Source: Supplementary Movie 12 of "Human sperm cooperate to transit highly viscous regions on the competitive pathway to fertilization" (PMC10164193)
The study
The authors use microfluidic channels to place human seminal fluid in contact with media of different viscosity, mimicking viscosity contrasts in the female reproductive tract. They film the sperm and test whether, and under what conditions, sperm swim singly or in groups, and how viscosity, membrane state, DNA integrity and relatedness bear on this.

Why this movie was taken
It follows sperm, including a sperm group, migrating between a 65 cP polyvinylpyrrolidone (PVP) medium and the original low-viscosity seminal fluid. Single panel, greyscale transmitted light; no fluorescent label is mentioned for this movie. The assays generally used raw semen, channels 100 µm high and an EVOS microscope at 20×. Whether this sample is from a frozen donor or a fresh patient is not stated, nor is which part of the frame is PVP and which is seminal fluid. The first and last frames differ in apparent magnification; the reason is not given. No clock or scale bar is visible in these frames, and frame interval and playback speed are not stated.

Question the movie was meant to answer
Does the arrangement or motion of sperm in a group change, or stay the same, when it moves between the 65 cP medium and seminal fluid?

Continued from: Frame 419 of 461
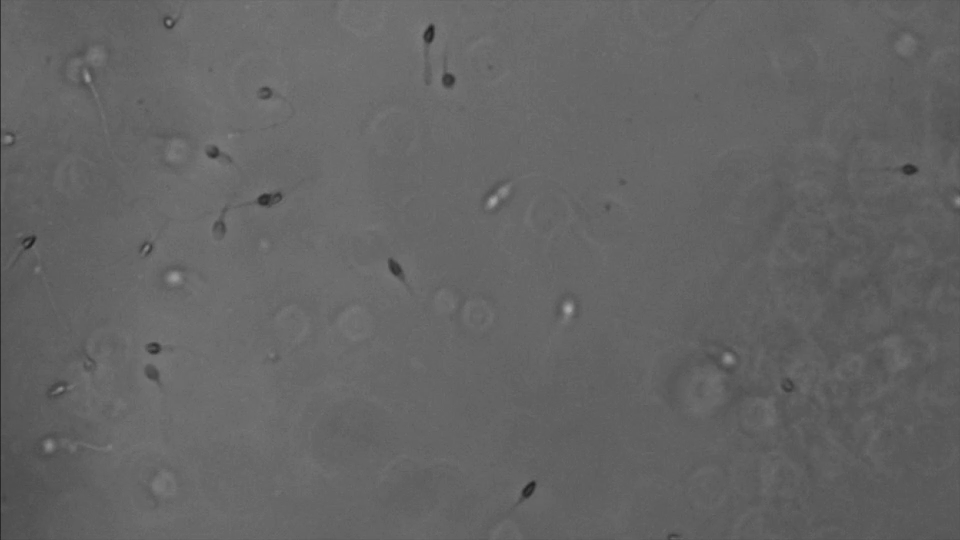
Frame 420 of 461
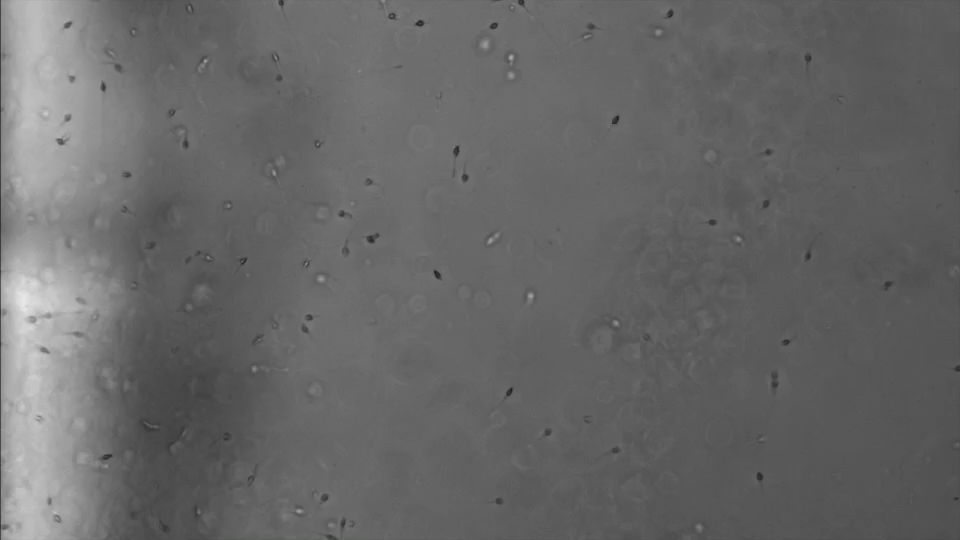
The sperm do not change behaviour here. The same cells reappear in the same arrangement at about half their former size, so the view has widened. The bright-headed pair is still joined with the same axis. The dark sperm still overlaps the paler head ahead of it, with the third cell close behind, but with almost no time elapsed this says nothing new about attachment.

The wider view shows many more sperm, mostly single and heading in different directions, with no large clusters or shared alignment. They are more crowded toward a broad bright and dark band running along one side, and some lie within it. The two sperm of the former central pair lie near the inner edge of that band, still separate, having swum toward it. The crowding suggests that the semen lies on that side, and the band could be a refractive gradient where PVP meets seminal fluid, but a channel or port edge would also fit. The bright pair lies farther from it.

Beyond the mottled area, two heads lie in line above a trailing tail. They are another candidate pair, pending movement.

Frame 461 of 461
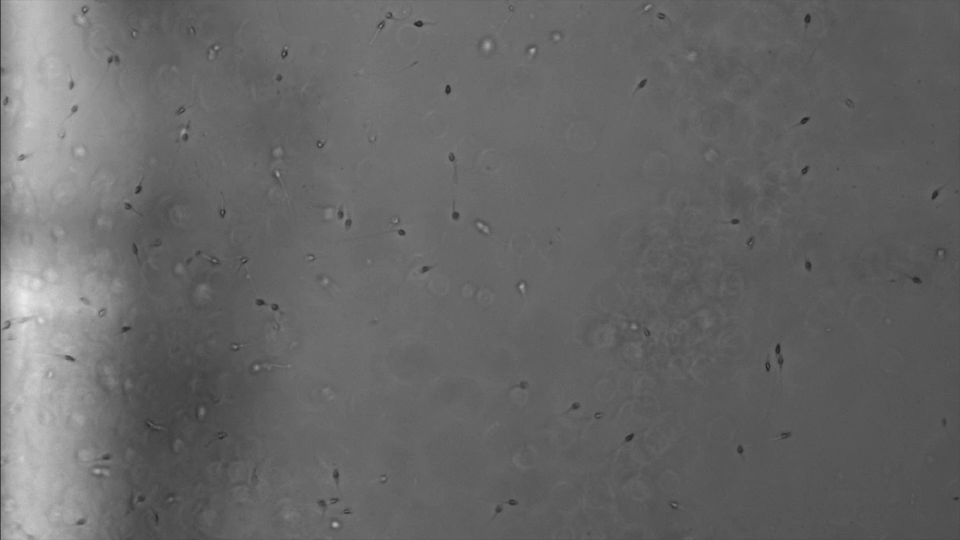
The bright-headed pair ends the movie joined and still rocking. Its axis swings back through nearly a right angle, reversing the previous swing, while its centre moves less than two head lengths. A persistent one-sided thrust would keep it turning one way, so alternating, mismatched thrust is likelier.

Other contacts prove brief. The sperm that approached the central pair's former follower draws level, overtakes it, and the two travel end to end toward the band with their gap widening again; no lasting group forms. The former leader stays apart. The dark sperm slides past the paler head and leaves it more than one head length behind, while the paler cell keeps moving by itself, which argues against pushing or head-to-head attachment.

The candidate pair beyond the mottled area swims as a unit, advancing about three head lengths in line. A third sperm meets it head-on and passes alongside without joining. Elsewhere, of two sperm with tails side by side, one swims away while the other stays nearly in place.

Some pairs therefore persist while the followed pair stays separated. That fits loosening after entry into seminal fluid, but without a visible boundary the movie cannot separate viscosity from ordinary variation.

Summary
Human sperm swim by dynein-driven flagellar bending, with drag dominating, so fluid viscosity and contact between cells shape their motion. No clock is shown, so times are frame numbers. Single sperm swam along separate headings throughout. The followed two-cell group stayed in contact from 1 to about 293, shifting between in-line, overlapping and V arrangements, usually slower than brisk singles. A third sperm approached by 69 but passed (78–87). A second close pair parted between 158 and 187, before the seminal fluid caption. Swimming stopped from about 187 to 268 only because the image was held.

After swimming resumed, the followed pair came apart: its gap opened from about 295, reached three head lengths by 317 and more than six by 391. Its two sperm then swam separately to the end. A different, bright-headed pair, present from frame 1 and seen again after the view was moved, stayed joined to 461 while rocking to and fro.

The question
Yes, for the followed pair: it kept contact in the viscous medium and split soon after the caption announcing seminal fluid (295–317), its members still swimming the same way (391). This matches the movie's published description, a migration "with disbanding". Its speed and flexible rearrangements before the split were broadly like those before the caption.

The movie cannot assign the split to viscosity. The second pair parted before the caption, other pairs stayed together to the end, and no boundary crossing is visible. The band seen at 420–461 is unidentified, though the separated sperm were swimming toward it. The caption says 100 cP where the description says 65 cP. In simulations, head yaw and pulling strokes in watery medium oppose clustering (PMC6197292), so a viscosity effect is plausible.

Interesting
1. The followed pair's leader slid ahead while sharing a heading with its partner, then swam nearly twice as fast (333–391); the joined pair's earlier pace lay between the two. A faster cell may have been held back by a slower one until a weak contact slipped. The speeds are clear, the cause is not. Pulling pairs apart with optical tweezers at matched viscosities would separate thrust from adhesion.

2. The bright pair rocks through roughly 80–140° every 40–50 frames, with little headway, both before and after the caption (1–187 and 269–461). Alternating thrust from two unsynchronised flagella could do this, and the constancy suggests that its surroundings did not change much. High-speed imaging of both flagella would test it.

3. A paler sperm travels tail-first for about five head lengths before a dark sperm reaches it (333–391), and keeps moving after the dark one slides past (420–461). Pushing is therefore unlikely; local drift or entangled tails fit better, since other cells nearby also move tail-first. My confidence is moderate. Tracer beads and viability staining would test it.

